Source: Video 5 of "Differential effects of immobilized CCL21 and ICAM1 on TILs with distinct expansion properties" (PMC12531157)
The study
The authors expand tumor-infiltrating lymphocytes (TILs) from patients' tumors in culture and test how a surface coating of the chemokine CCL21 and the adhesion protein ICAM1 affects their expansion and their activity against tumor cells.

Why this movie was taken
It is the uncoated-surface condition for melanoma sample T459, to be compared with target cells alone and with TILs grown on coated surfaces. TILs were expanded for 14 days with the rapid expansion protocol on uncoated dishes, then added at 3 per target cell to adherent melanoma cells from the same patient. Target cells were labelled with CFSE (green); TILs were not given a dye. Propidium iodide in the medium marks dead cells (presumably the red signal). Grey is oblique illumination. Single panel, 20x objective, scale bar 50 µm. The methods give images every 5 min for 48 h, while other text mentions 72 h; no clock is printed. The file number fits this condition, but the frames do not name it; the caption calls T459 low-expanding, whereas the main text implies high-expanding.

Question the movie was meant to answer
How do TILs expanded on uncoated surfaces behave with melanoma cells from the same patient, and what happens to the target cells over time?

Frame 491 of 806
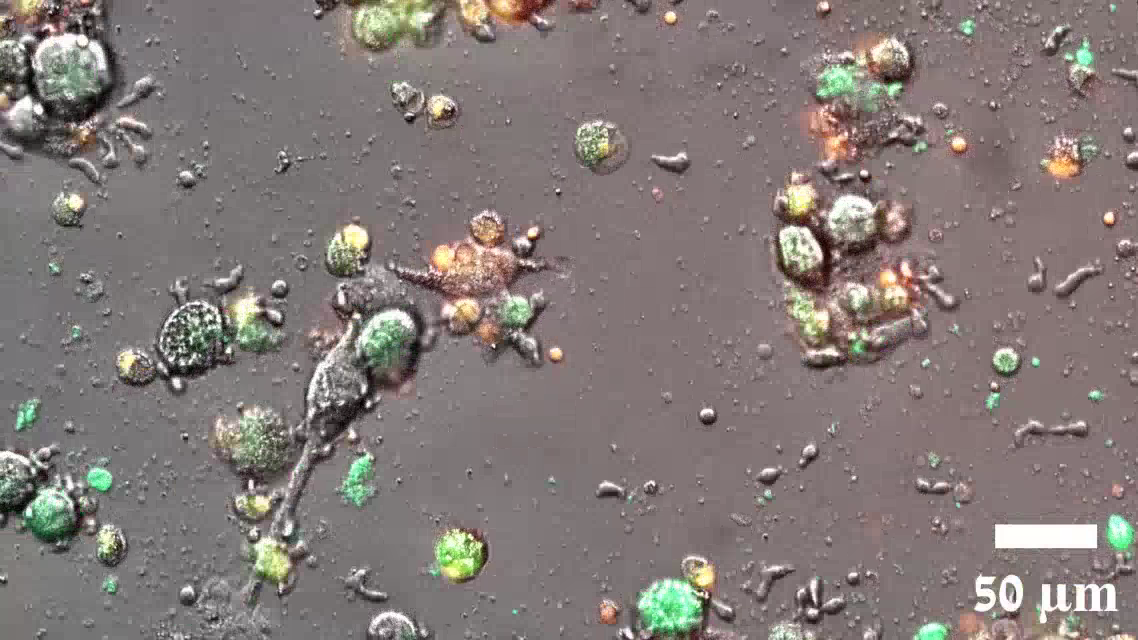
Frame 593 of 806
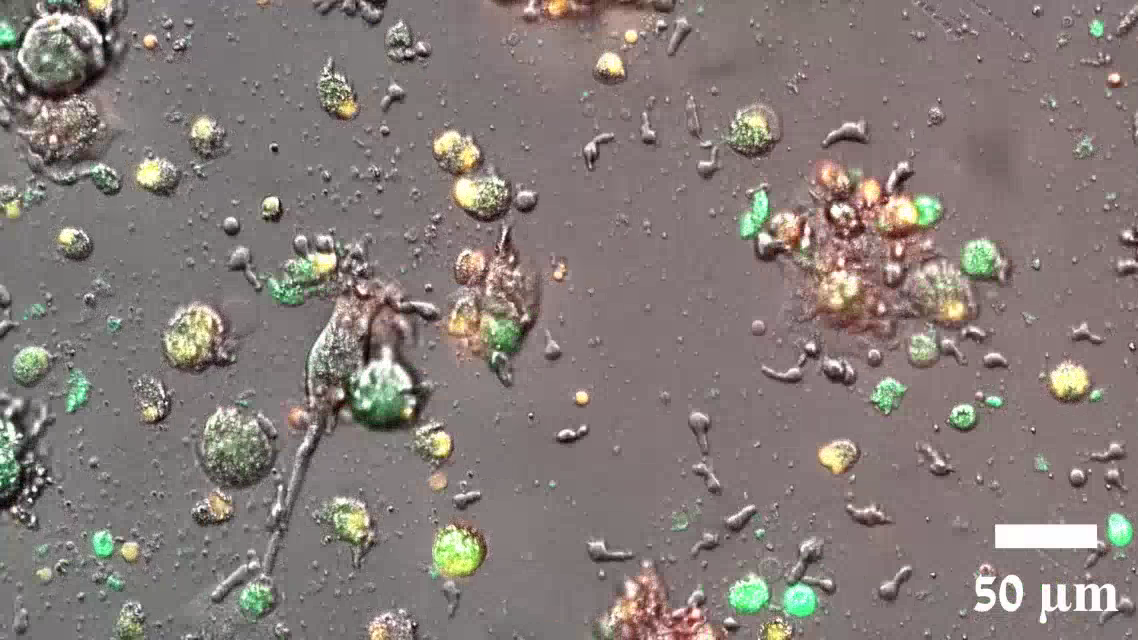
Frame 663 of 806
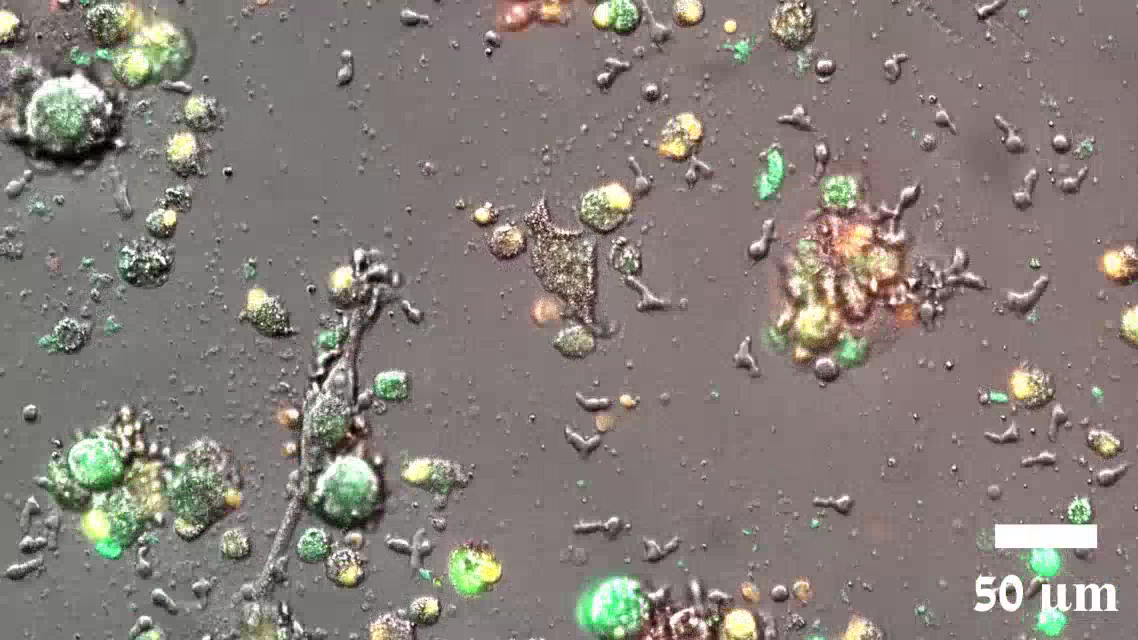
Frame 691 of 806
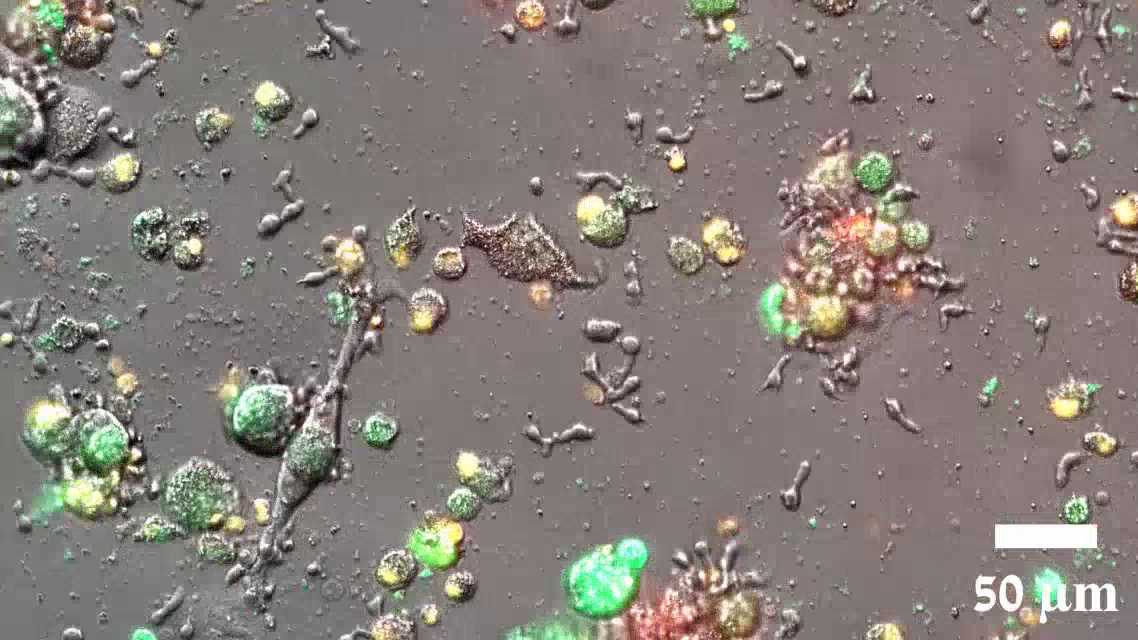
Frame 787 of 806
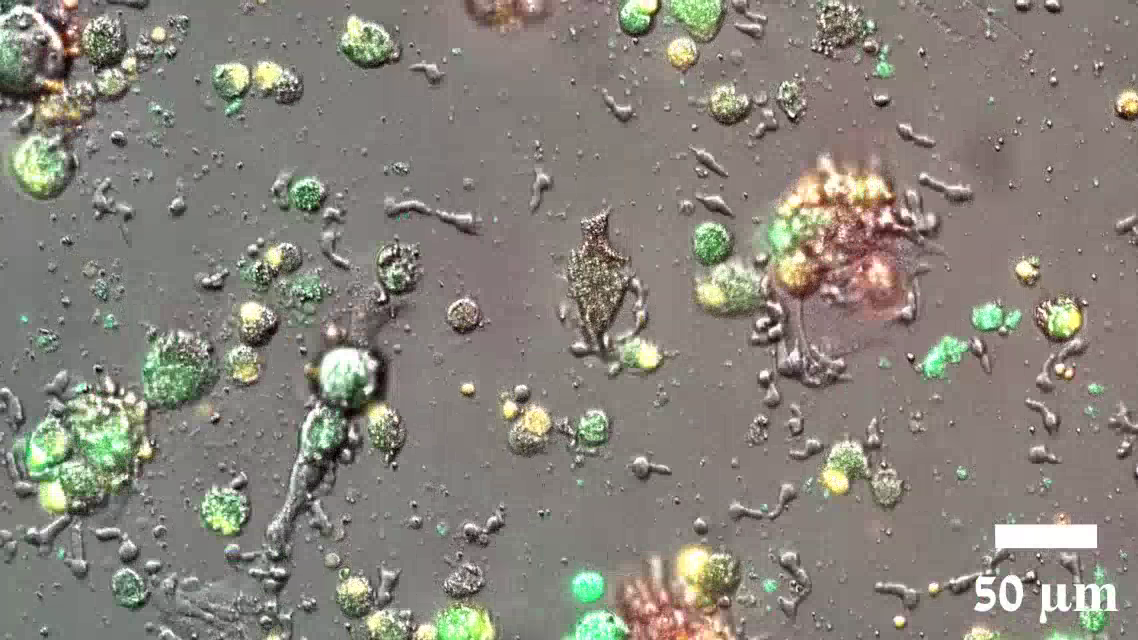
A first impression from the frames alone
The surviving spindle appears to gain CFSE signal late, while touching a CFSE-rich cell. Seen: the spindle body is nearly CFSE-free and granular from about 299 to 491, with only patchy overlap. From about 663 it carries a CFSE-like signal, and by 713-805 a distinct compact, nucleus-sized patch. Established: CFSE binds proteins covalently and cannot be made anew, so a living cell should only dim. Inference: the spindle may take up labelled protein from its companion or from dead neighbours by trogocytosis, engulfment, a bridge or partial fusion. It may instead become more autofluorescent under stress, or thicker. A raised display gain for the fading dye is the main rival. If uptake is real, the survivor is feeding on, or exchanging material with, its neighbours.

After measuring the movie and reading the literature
A surviving melanoma cell turns green again late
Late in the movie one surviving melanoma cell really does gain green signal in the granular middle of its body, but cells in the culture without immune cells also turn green again, and a single dye in a processed movie cannot say whether the cell took up a neighbour's dye.

The tests that would settle the cause (raw intensities, z-sections, undyed targets, two dyes) cannot be run on this file. What follows is one cell in one compressed movie.

CFSE binds proteins covalently and should only fade in a living cell (established). A survivor that becomes greener late therefore looks like a cell taking dye from its neighbours. I asked whether the gain is real and whether that reading is needed.

The gain is real in the one spindle measured. Green excess in its granular centre averages 1.3 at frames 331-565, 10.7 at 575-681 and 30.0 at 691-805, while its round companion falls on average from 52 to 36, unevenly. Whole-box green also rises several-fold. Between 757 and 777 the companion is clear of the cell and the patch stands alone. Gain alone fails: the ends of the same cell stay near zero and the mean over textured objects is nearly flat. The patch does not look like the nucleus; it fills a granular zone between two smooth ovals and carries no red.

The cause is open. In the same patient's cells without TILs, 3 of 3 adherent cells measured also re-green and then lose some of it; the clearest goes 47.8, 0.2, 32.3, 2.6. It looks compact when green and spread when grey. So re-greening does not require killing. This fits residual dye crossing a display floor, but does not exclude uptake, as CFSE debris is present there too, and that movie also sharpens around the same time.

Several measurements go against my preferred reading. Weak-green area rises in both T459 TIL movies and falls in the TIL-free one. The medium greens late in the same two movies, near the spindle's onset. No collapse of the granular zone was found. These fit uptake or autofluorescence better than thickening. Against uptake, the companion lay beside the spindle in sampled frames 331-565 without any gain, no transfer was seen, and a dead neighbour also gains slightly. Yellow-green specks over the spindle near 305-315 are ambiguous.

The paper text and the Supplementary Fig. 5 legend treat green simply as live target; that figure's image was not viewed. Uptake of CFSE-labelled necrotic debris by living cancer cells is already published, with inhibitor and lysosome controls, so only the setting would be new.

I give about 55% to residual dye or autofluorescence, 30% to uptake, 10% to a hidden cell and 5% to display or focus alone.

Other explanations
1. Uptake of CFSE-labelled protein from debris or the companion (about 30%). For: gradual gain, granular perinuclear place, abundant CFSE debris, onset (593-621) near the late rise of green in the medium in both T459 TIL movies, more weak-green area in those movies only, yellow-green specks over the spindle at about 305-315 that could be attached or ingested. Against: re-greening without TILs (CFSE debris is present there too, so not decisive); no transfer seen; the companion lay beside or against the spindle in sampled frames 331-565 with no gain; the specks were followed by some 250 frames near zero. 
2. A CFSE-positive cell or fragment under or inside the spindle (about 10%). For: compact patch with a dark hole at 761-781. Against: gradual rise, no entry seen; no z-stack. 
3. Display gain or focus alone (about 5%). Against: companion falls on average, ends of the cell stay near zero, mean green of textured areas nearly flat (6.6 at 561, 7.0 at 761, 6.4 at 801). For: whole-frame sharpness is higher after about 750, though that is after the onset. 
4. Overlap or glare from the companion: adds to some frames, excluded as whole cause by 757-777. 
5. Death or PI bleed-through: no red in the patch. A neighbouring dead cell shifts from red towards yellow-green, its green excess going from about -3 (437-491) to between -1 and 9 (after 645): a small gain without life, so part of the late rise may be nonspecific.

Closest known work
Nearest, opened: PMC7048872, breast cancer cells take up CFSE-labelled necrotic debris by macropinocytosis, with LysoTracker, the inhibitor EIPA and confocal imaging, and not apoptotic cells. Same: CFSE from dead cells inside living cancer cells. Differs: added debris, starved cells, 1 h uptake. Left as new if uptake were proved: the setting only (a melanoma survivor under autologous TIL attack). PMC6695441 (opened in passages): normal tissue cells engulf dead neighbours; whole-cell engulfment, no TILs. Abstract only: PMC10544585 (cell-in-cell structures and therapy resistance), PMC11967428 and PMC12121793 (cancer cells gaining immune-cell proteins).

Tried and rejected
Global gain as the whole cause: companion and textured-area mean do not rise with the spindle. Background drift: subtracted locally. Companion overlap: separated frames still positive. Stationary ghost near (403,560) as gain reference: failed, other objects enter the window and it leaves. Large round cell in Video 4 as reference: failed, its dye shifts away from the circle centre. Whole-frame sharpness: no jump in the main movie at onset, but local focus on the spindle cannot be checked. Granular-zone collapse: looked for along the axis, not found.

